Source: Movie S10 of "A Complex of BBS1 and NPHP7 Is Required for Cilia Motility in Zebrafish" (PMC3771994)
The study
The authors use morpholinos to knock down bbs1 and nphp7.2, the zebrafish versions of genes linked to Bardet-Biedl syndrome and nephronophthisis, and examine embryo development and cilia in several organs.

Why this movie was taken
It is the control for a set of three nasal pit movies; the other two show a bbs1 and an nphp7.2 morphant. It shows the nasal pit of a living control embryo in tricaine, treated with PTU to suppress pigment. The methods say wild-type controls received p53 morpholino. The age is given as 72 hours post-fertilization in the results but 55 in the methods. This is a single greyscale view by ordinary videomicroscopy, with no fluorescent marker described, through a 63× water immersion lens. Arrows (cyan, visible in the first frame but not the last) mark the border of the nasal pit. Frames were acquired at 250 per second and are replayed at 30 per second, so 250 frames would cover about 1 s if none were dropped. No scale is given.

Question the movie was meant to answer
Do the cilia along the nasal pit of a control embryo move, and if so, where and in what pattern?

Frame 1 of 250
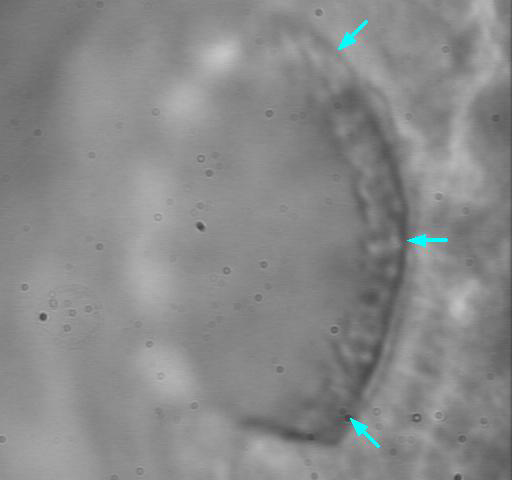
The nasal pit is an open, fluid-filled cup lined by the olfactory epithelium. In zebrafish larvae, other work places multiciliated cells mainly around its rim, where dynein-driven cilia beat at roughly 20-25 Hz at 4 days (PMC8393663, PMC9940908) and draw water across the olfactory sensory neurons, whose own immotile cilia carry odorant receptors. Tricaine acts mainly on neural voltage-gated sodium channels (PMC4121177), so it stops nerve-driven movement but should leave the dynein motors able to work. Bbs1 belongs to the BBSome, which moves membrane proteins through cilia, and the nephronophthisis genes are also tied to cilia, so this control sets the normal motility against which the two knockdowns are judged.

Here the epithelial border forms a smooth, continuous curve, and a fringe of fine, streaky material lines its inner side, with slender processes angled into the lumen near one end. This fringe is probably a dense band of cilia, seen only by refractive contrast; some of its texture could be apical cell surface or mucus. It follows much of the marked border, while the rest of the lumen looks empty and the opposite wall is out of focus, so cilia there cannot be judged. One frame cannot show beating; at 250 frames per second, a 25 Hz stroke would span about ten frames.

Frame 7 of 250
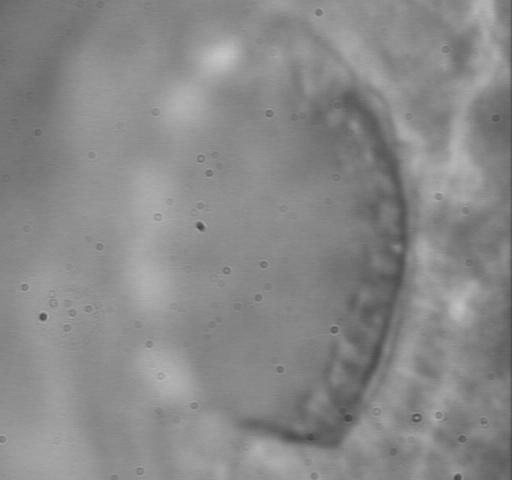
The cilia lining this control nasal pit are moving. Over about 24 ms, if no frames were dropped, the fringe rearranges from one frame to the next. The whole pit and the tissue behind it also shift slightly together toward the lower corner, but this small common shift leaves the epithelium unchanged in shape and accounts for almost none of the change in the fringe. Heartbeat, muscle twitch or drift of the embryo therefore cannot explain it. This supports reading the fringe as motile cilia and argues against static mucus or apical cell surface as its main source.

Near the pit's lower corner, fine slanted processes shift and regroup into broader strands reaching into the lumen, while along the upper-middle border the fringe loses its sharp inner edge. Neighbouring stretches therefore differ in phase, as a metachronal wave or loosely coordinated patches would; this interval cannot separate the two.

Dynein sliding of axonemal microtubules probably drives the bending. The interval covers just over half a 25 Hz cycle, too little to measure frequency or identify the power stroke. Flow is also untested, because the specks over the lumen stay fixed while the tissue shifts, so they are probably dirt in the optics.

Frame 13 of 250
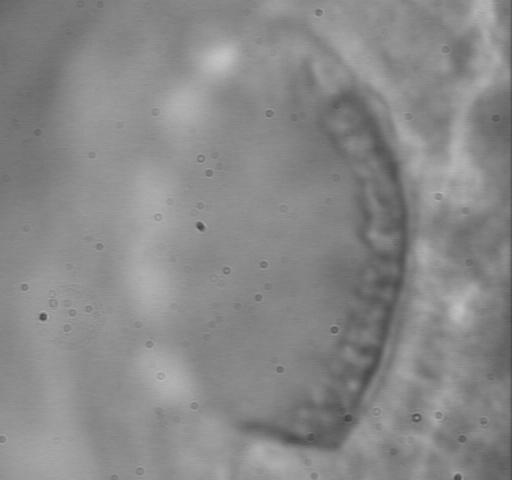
The nasal pit cilia continue through a single beat, with neighbouring groups in different phases. Along the lower and middle border, the cilia gather into distinct strands pointing into the lumen within the first 8-12 ms, then shorten toward the epithelium and change less. Along the upper border, the fringe stays diffuse at first, then draws into a continuous band with a crisp inner edge over the last 8-12 ms, ending in a hook at mid-border.

That edge was also sharp in frame 1 and lost by frame 7, but the array has not come back to where it started: the upper and middle cilia in particular are arranged differently in frames 1 and 13. One full beat therefore probably takes more than 12 frames, which puts the frequency below about 20 Hz if none were dropped.

The crisp edge probably forms where many cilia bend together, though cilia swinging into focus could look similar. The offset between lower and upper cilia fits a metachronal wave, but in a repeating motion the order of two distant groups does not give a direction, and patches with fixed phase offsets remain possible.

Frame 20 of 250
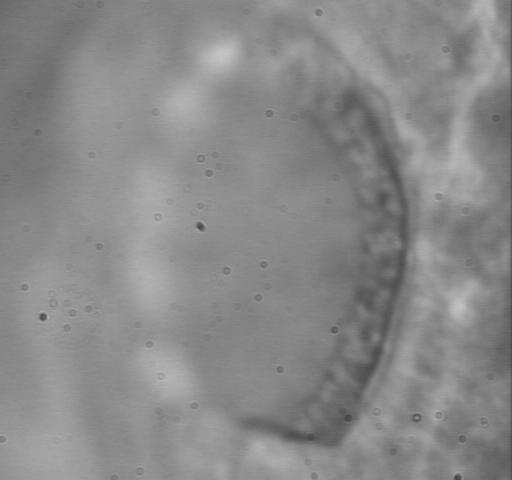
The nasal pit cilia complete their first full beat here and begin the next. The upper cilia hold their continuous band, with its crisp inner edge, for about the first 8-16 ms. The band then breaks into separate clumps and its edge blurs by frame 20. Meanwhile the lower cilia, compact at first, separate into slanted strands reaching into the lumen, again out of step with the upper ones.

The first real return falls in this interval. By frame 18 the upper and lower cilia look as they did at frame 2, and by frame 20 the mid-border cilia do too. That gives about 16 frames per beat for the upper and lower cilia and about 18 at mid-border, or roughly 14-16 Hz if none were dropped.

The hook at mid-border slides toward the lower end as it loosens, and so do neighbouring features. This favours a travelling wave over patches that simply switch in place, though cilia sweeping sideways could look similar. The pit and the tissue behind it swing back together toward the upper end, so that movement belongs to the whole preparation and not to the cilia.

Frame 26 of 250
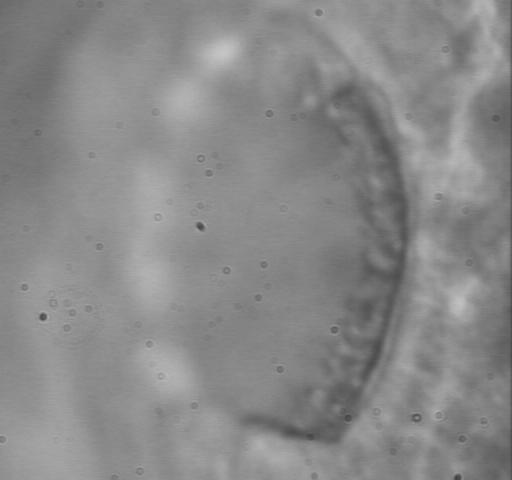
The nasal pit cilia are gathering into an ordered array again, as expected if they beat steadily. The loose clumps along the upper and middle border break up over the first 8-12 ms, when some mid-border cilia point almost straight into the lumen. These cilia then appear as long oblique strands leaning toward the pit's upper end, and the band's inner edge and the mid-border hook re-form, though less crisply than at frame 13.

The array at frame 26 is closest to that at frames 9-11, not frame 13, so the cilia have come round once in 15-17 frames and have not yet reached the fully banded state. That again fits about 15 Hz if no frames were dropped.

The lean probably records part of the stroke, but without visible flow I cannot tell power from recovery. Lower cilia lose their separate strands as the upper ones align, so the phase offset persists. The hook re-forms somewhat nearer the lower end than at frame 13, so it is a passing state of the beat and does not mark one fixed group of cilia.

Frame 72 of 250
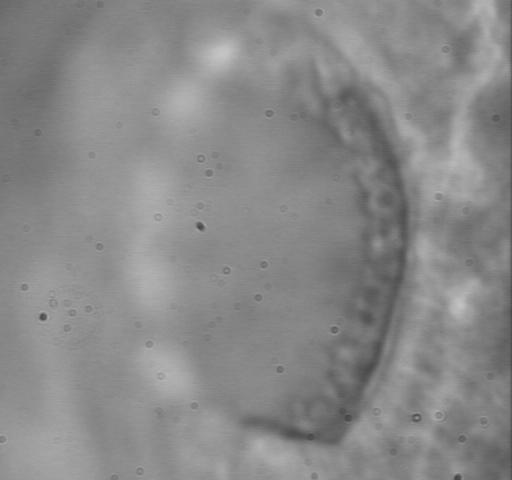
The nasal pit cilia are still beating after nearly three more cycles, so this control epithelium sustains its motility. The arrangement at frame 47 returns at frames 62-65, and that at 72 resembles frames 54-59. The beat takes 15-17 frames in the upper and lower cilia and about 18 at mid-border, or roughly 14-16 Hz if none were dropped.

The beats are not identical. Mid-border cilia repeat their shapes closely, while the upper ones return less exactly, as a smooth band in some beats and a clumpier one in others. Neighbouring cells therefore probably couple loosely, perhaps through the fluid, although cilia crossing focus could add variation.

Features along the upper-middle and middle border keep moving toward the pit's lower end, which favours a metachronal wave over fixed patches. In each beat they also move from the epithelial surface out toward the lumen, as bends travelling from ciliary base to tip would; obliquely leaning cilia sweeping sideways could produce part of both movements. The whole pit sways together about every 25 frames, by up to about a fifth of the fringe's depth. That is too fast for an embryonic heartbeat and slower than the ciliary beat, so it is probably vibration of the preparation. Flow remains untested.

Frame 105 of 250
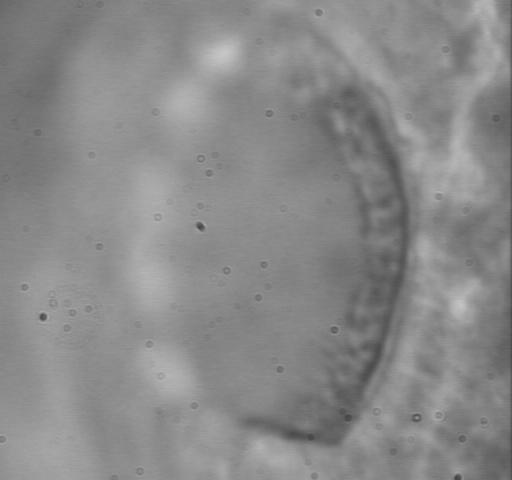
The nasal pit cilia keep beating at the same pace through another two cycles, with no sign of slowing. The cilia at the pit's upper end extend as a slender fan around frames 84-86 and again around 99-101, and have largely withdrawn from view near 80 and 95. That is about 15-16 frames per beat, or 16 Hz if no frames were dropped. Mid-border cilia take about 18 frames, so they beat a little slower, near 14 Hz. At frame 86 the fan accompanies a well-defined upper edge.

By frame 105 the array resembles that at 87-90 all along the border, closely in the middle and lower cilia and only loosely in the upper ones. The cilia therefore keep a steady frequency while their local arrangement varies, as expected from loose hydrodynamic coupling.

Features along the upper-middle and lower-middle border continue to move toward the lower end, so a metachronal wave remains plausible. The whole pit still sways slightly as one piece, but the epithelium does not change shape, and fluid transport remains untested.

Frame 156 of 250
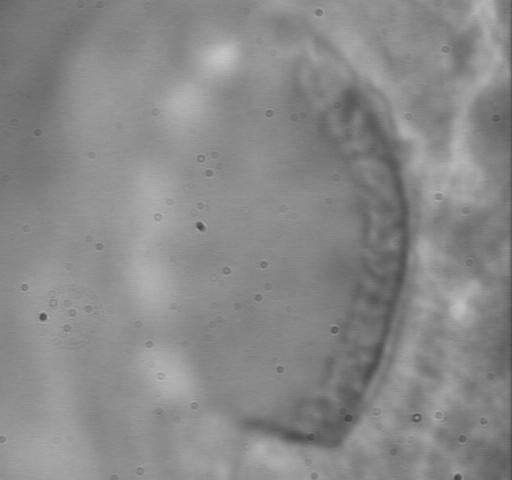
The nasal pit cilia keep beating about 200 ms later, with no sign of slowing or lost coordination, so their dynein motors are probably still driving bends under tricaine. Their shapes recur about 16 frames apart in the upper cilia: these draw into a smooth band with a firm inner edge near frame 137 and again near 152-153. The array at 156 likewise resembles that at 140-141 in the upper cilia and 138 at mid-border. That fits about 14-16 Hz if no frames were dropped, with the mid-border cilia the slower.

The firm edge lies over the upper cilia near 137 and farther toward mid-border by 145-147, before the upper band forms again. Features along the middle and lower-middle border also move toward the lower end throughout, which strengthens the case for an upper-to-lower wave, perhaps coordinated through the fluid, although cilia crossing focus could imitate it. Near the lower corner, cilia stand as separate strands at 150 while the upper ones are banded, so the phase offset persists.

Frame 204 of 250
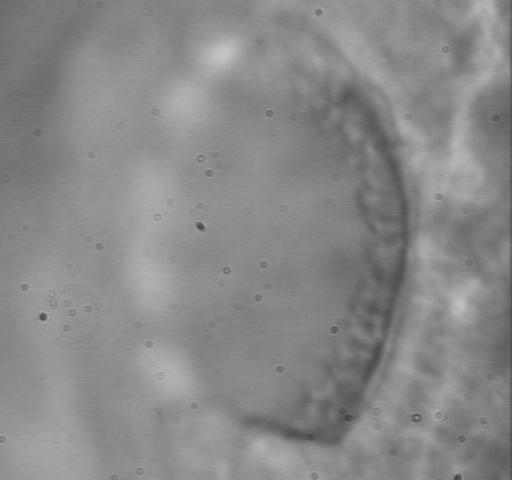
The nasal pit cilia are still beating about 190 ms later, at an unchanged pace and over the same stretch of epithelium, so the control sustains its motility for roughly 0.8 s if no frames were dropped. By frame 204 the cilia along the whole in-focus border have come back close to their arrangement at 186-187. The fan of processes at the pit's upper end at 185 likewise returns at about 201. Beats take about 16 frames in the upper cilia, 17 in the lower and 18 at mid-border, again about 14-16 Hz.

The returns are good but not exact. Mid-border cilia appear as long oblique strands at 197-201, just before the crisp edge and hook re-form around 204. Because the mid-border cilia beat slightly slower than the upper ones, the two stretches slip in relative phase from beat to beat, so neighbouring cells probably synchronise only locally. In the larval zebrafish nose, other work also found patches of differing frequency with synchrony only nearby (PMC9940908).

Features still move from the upper toward the lower end along most of the border, consistent with a wave. Flow remains untested.

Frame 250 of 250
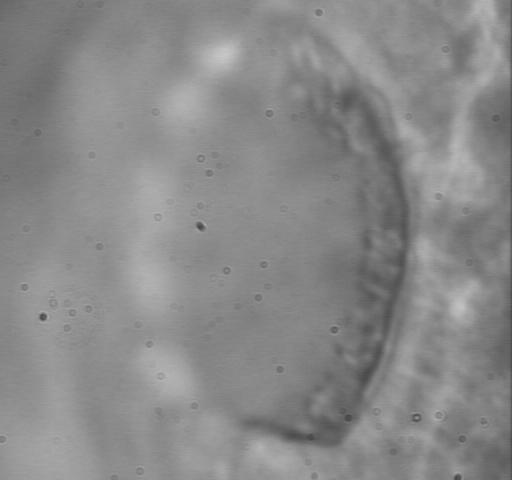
The nasal pit cilia are still beating at the end, so this control epithelium keeps up about 14-16 Hz for the full second, if no frames were dropped. The arrangement at frame 231 comes back at 247 along the whole in-focus border, and that at 234 comes back at 250 in the upper and lower cilia, 16 frames apart in each case. At mid-border frame 250 is closest to 232, so these cilia remain slightly slower.

Features along the upper-middle to lower-middle border still travel toward the lower end, as in earlier beats. This favours a metachronal wave running from upper to lower, although cilia sweeping sideways or crossing focus could mimic it. The returns are partial, so phase varies locally, as loose coupling through the fluid would allow.

Motile cilia therefore line most of the in-focus border of this pit, beating at similar but not identical rates and without full synchrony. The slight sway of the whole pit also continues, affecting epithelium and opposite wall alike, and is separate from the beat. Whether the cilia move fluid, and what the opposite wall's cilia do, remain unknown.

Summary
Motile cilia line the inner face of the control nasal pit and beat throughout the roughly 1 s recorded, if no frames were dropped. Dynein probably bends each axoneme, and the beating continues under tricaine. By about 24 ms (frame 7) the fringe had rearranged, and by about 64-72 ms (frames 18-20) its first full beat was complete. Similar shapes then recurred about every 16 frames in the upper cilia, 16-17 in the lower and 18 at mid-border through frame 250, implying about 14-16 Hz with no visible slowing. The whole pit and surrounding tissue also sway together near 10 Hz by a small amount, probably vibration of the preparation; the ciliary beat remains when this is removed.

Neighbouring cilia have similar but not identical rates and differ in phase. Followed along the curved border, features run mostly from the upper toward the lower end, from the upper part through the lower third, but not at the two extremes. This strengthens the case for a travelling (metachronal) wave over fixed patches, although cilia sweeping sideways could draw similar streaks. Features also move from the epithelium out toward the lumen in each beat, as base-to-tip bends would. The pattern is irregular, as expected if coupling, probably through the fluid, is loose. In other work such beating draws water over olfactory neurons; flow was not seen here.

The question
Yes: the cilia of this control pit move. They do so along most of the in-focus border between the arrows, from the upper end through mid-border to the lower corner. Frames 1-7 show the movement, frames 2 and 18 and frames 9-11 and 26 the first returns, and frames 47 and 62-65, 186-187 and 204, and 231 and 247 the same rhythm later.

The pattern is rhythmic, about 14 Hz at mid-border and 15-16 Hz nearer the ends, with local phase differences and a probable upper-to-lower wave. The movie answers whether cilia move clearly, but where and in what pattern only partly: the opposite wall is out of focus, individual strokes cannot be followed, and frequency depends on no dropped frames. It shows one embryo and cannot establish any morphant difference.

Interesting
1. Activity along most of the border travels predominantly one way, but the lateral order is lost or reversed at the extreme upper end and the lower corner. The ciliated cells could share a planar orientation that turns around the rim. I am moderately confident of the direction, less so that it is a wave and not a sideways stroke of leaning cilia. In other zebrafish noses wave direction is stable and differs between left and right (PMC9940908). Labelling basal feet, with fast imaging and tracer beads in both noses, would separate wave, stroke and flow directions.

2. Mid-border cilia beat about 2 Hz slower than the upper ones, and shapes recur only partly from beat to beat. This suggests synchrony within local patches, probably by weak hydrodynamic coupling, as reported at 4 days (PMC9940908). I am fairly confident of the difference, but one second limits its precision. Longer recordings with labelled single cells, and raised fluid viscosity, would test whether patches follow cells and coupling.

3. The beat is slower than the roughly 20-25 Hz reported at 4 days (PMC8393663, PMC9940908). Younger age, temperature, tricaine or the control morpholino could contribute, or the true frame interval could differ from the stated one. My confidence in a biological cause is low. Recording uninjected siblings from 2 to 4 days at a fixed temperature, with and without tricaine and with time-stamped frames, would distinguish these.

